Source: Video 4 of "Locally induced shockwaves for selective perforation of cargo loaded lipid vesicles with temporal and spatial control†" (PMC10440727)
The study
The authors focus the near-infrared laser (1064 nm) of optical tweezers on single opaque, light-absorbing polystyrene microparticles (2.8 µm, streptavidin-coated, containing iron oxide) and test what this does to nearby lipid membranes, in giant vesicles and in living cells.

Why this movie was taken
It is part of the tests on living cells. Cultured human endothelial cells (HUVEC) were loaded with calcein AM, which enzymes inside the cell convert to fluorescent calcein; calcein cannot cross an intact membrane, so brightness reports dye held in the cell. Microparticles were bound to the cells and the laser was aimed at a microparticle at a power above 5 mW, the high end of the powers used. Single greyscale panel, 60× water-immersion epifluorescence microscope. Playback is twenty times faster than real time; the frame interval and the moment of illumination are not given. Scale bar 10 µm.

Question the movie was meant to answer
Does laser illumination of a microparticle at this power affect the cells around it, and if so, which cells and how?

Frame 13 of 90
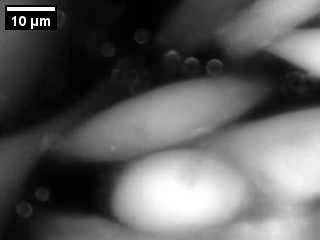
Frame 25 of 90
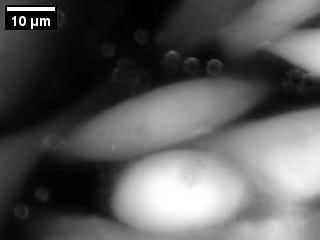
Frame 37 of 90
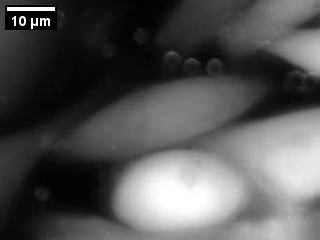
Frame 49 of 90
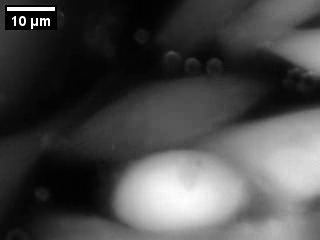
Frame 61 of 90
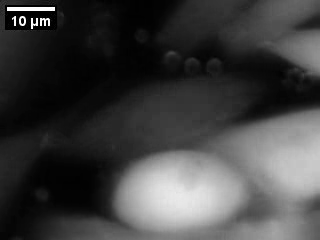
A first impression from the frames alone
The wounded cell drains as a gradient first, then as one mixed pool, and the early drain looks slightly faster. Seen: the cluster is disturbed in frame 30 and gone by frame 32. Calcein loss is then about 11% on the cluster side against 2% at the far tip. Frame 34 still shows the cluster side dimmer, and the difference is largely gone by frame 49. From the noted losses, the early rate is roughly 4-5% per frame up to frame 37, then about 3.4% per frame. Established: a small dye usually crosses a cell of this length within seconds. Inference: a gradient lasting several frames means either that outflow competed with diffusion, so the opening was large at first, or that the crowded spindle mixes slowly. The later slowing allows partial narrowing without full resealing. One trace may therefore contain both an opening size and a repair rate.

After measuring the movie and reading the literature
Punctured cell loses dye first beside the wound
In the one punctured cell filmed, dye faded first opposite the laser-hit bead and one to two seconds later at the far tip, as expected if dye leaks from one spot while still spreading inside the cell; the proposed narrowing of the hole is not shown.

Limits first: this is one punctured cell in one compressed movie, with no second example and no mobility measurement in unwounded cells. One check went partly against the reading, as described below.

A bead at the edge of a spindle-shaped endothelial cell is hit by the laser, and the cell loses its calcein. The paper says only that membrane was torn off and brightness fell rapidly. The first reader proposed that loss starts beside the bead cluster, that the cell then behaves as one pool, and that the hole may narrow.

The first part holds. At frame 32 the region opposite the cluster had lost 11% and the far tip 2%. Time to reach 90% was earliest about 15 um from the left end, near the laser dot of Fig. 3c, and 3.6 frames later at the right tip. The delay is 0.10-0.13 s per um if playback is 30 frames per second, which the figure's time labels support. Before the event the near/far ratio was steady to 0.4%. Five neighbours changed by 0-2.5%, against 13.6% in the wounded cell.

Two things distort frames 30-33: the cluster's own light disappears, and the cell edge moves outward by about half a micrometre. Renormalising at frame 33 cancels any fixed step. The lag toward the right tip then persists in three of three bands, but the lag at the left end is lost. Subtracting background taken beside the cluster also removes most of the early gradient, though that background itself changes. A flexible, instantly mixed model fits only modestly worse than one with lags. One draining vesicle, 27 um across, showed no ordered lag beyond a 1-3% lead in two sectors.

The second part is roughly right: the near/far difference shrinks to about 8% by frame 49, but the left third stays about 15% low. The third part is not shown. A constant offset of eight grey levels makes the loss rate level from frame 33 to 90, and one exponential plus a constant fits frames 35-90 closely. Early and late rates with free offsets are 0.049 and 0.047 per frame, although sink models slightly prefer a faster start.

Inference: an opening of roughly constant size drains dye about as fast as it diffuses along the cell. The mobility estimate, 30-100 um2/s, is only an order of magnitude. The paper does not describe or plot this. The nearest opened work tracks dye entering a wounded cell and treats that cell as mixed. This is an expected physical effect, seen once.

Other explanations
1. Light lost with the cluster (sole cause about 7%; contributor likely). For: cluster brightness 17 to 10 counts at frame 32; the ratio dips with it at frame 30; the left arm vanishes when renormalised. Against: the right-hand lag survives renormalisation in 3 of 3 bands, and the deficit is on the far side too.
2. Cell movement or thinning (main cause about 15%; contributor likely). For: the edge moves 0.4-0.6 um; an upper-half integral cuts the frame 32 loss to 6% against 0%. Against: the far tip keeps lagging after frame 33.
3. Hole narrows with time (about 10%). For: raw slowing; sink models with two rates fit a little better (early rate 1.2-1.35 times higher, rms 0.0141 to 0.0120). Against: a constant offset removes the slowing; rates 0.049 and 0.047; neighbours bleach at 0-1.7%/frame; an earlier fit preferred an opening that grew.
4. Bleaching (<2%): cannot start abruptly in one cell.
5. Compression (<3%): the right-hand trend is smooth over four thresholds.

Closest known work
Nearest opened: PMC7589565. A bubble-made pore lets propidium into a stem cell from the wound site, and 1D diffusion is used for transfer between cells. Same: point wound, dye spreading by diffusion. Differs: influx of a binding dye, and the wounded cell is treated as mixed. Left as new: a time-ordered calcein loss along one draining endothelial cell.
PMC5766267 (opened): laser-bubble lysis of calcein-loaded cells, neighbours spared; in the passages read, loss is integrated over an area.
PMC3393724 (opened): 1D diffusion-plus-bleaching fit for fluorescein in cilia; method only.
PMC6962462 and PMC10308995: abstracts only (photoacoustic poration; resealing time).
PMC10440727: source, opened.

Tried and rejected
- Pore narrowing from the rate change: an offset flattens it.
- Symmetrical spread to both tips: left lag lost on renormalising, so narrowed to the right side.
- Local background from outside the upper edge: it falls when the cluster vanishes; used anyway, the early gradient largely disappears. I regard it as biased, but it counts against.
- Fits with free offsets: D and onset trade off; some onsets were impossible, near frame 6. The lag fit gave impossible left lags, frames 24-26.
- Frame 30 dip as first leakage: mostly reverses.
- First vesicle regions and the bead sector: bead in the way.
- Searches for a published calcein mobility: none usable.

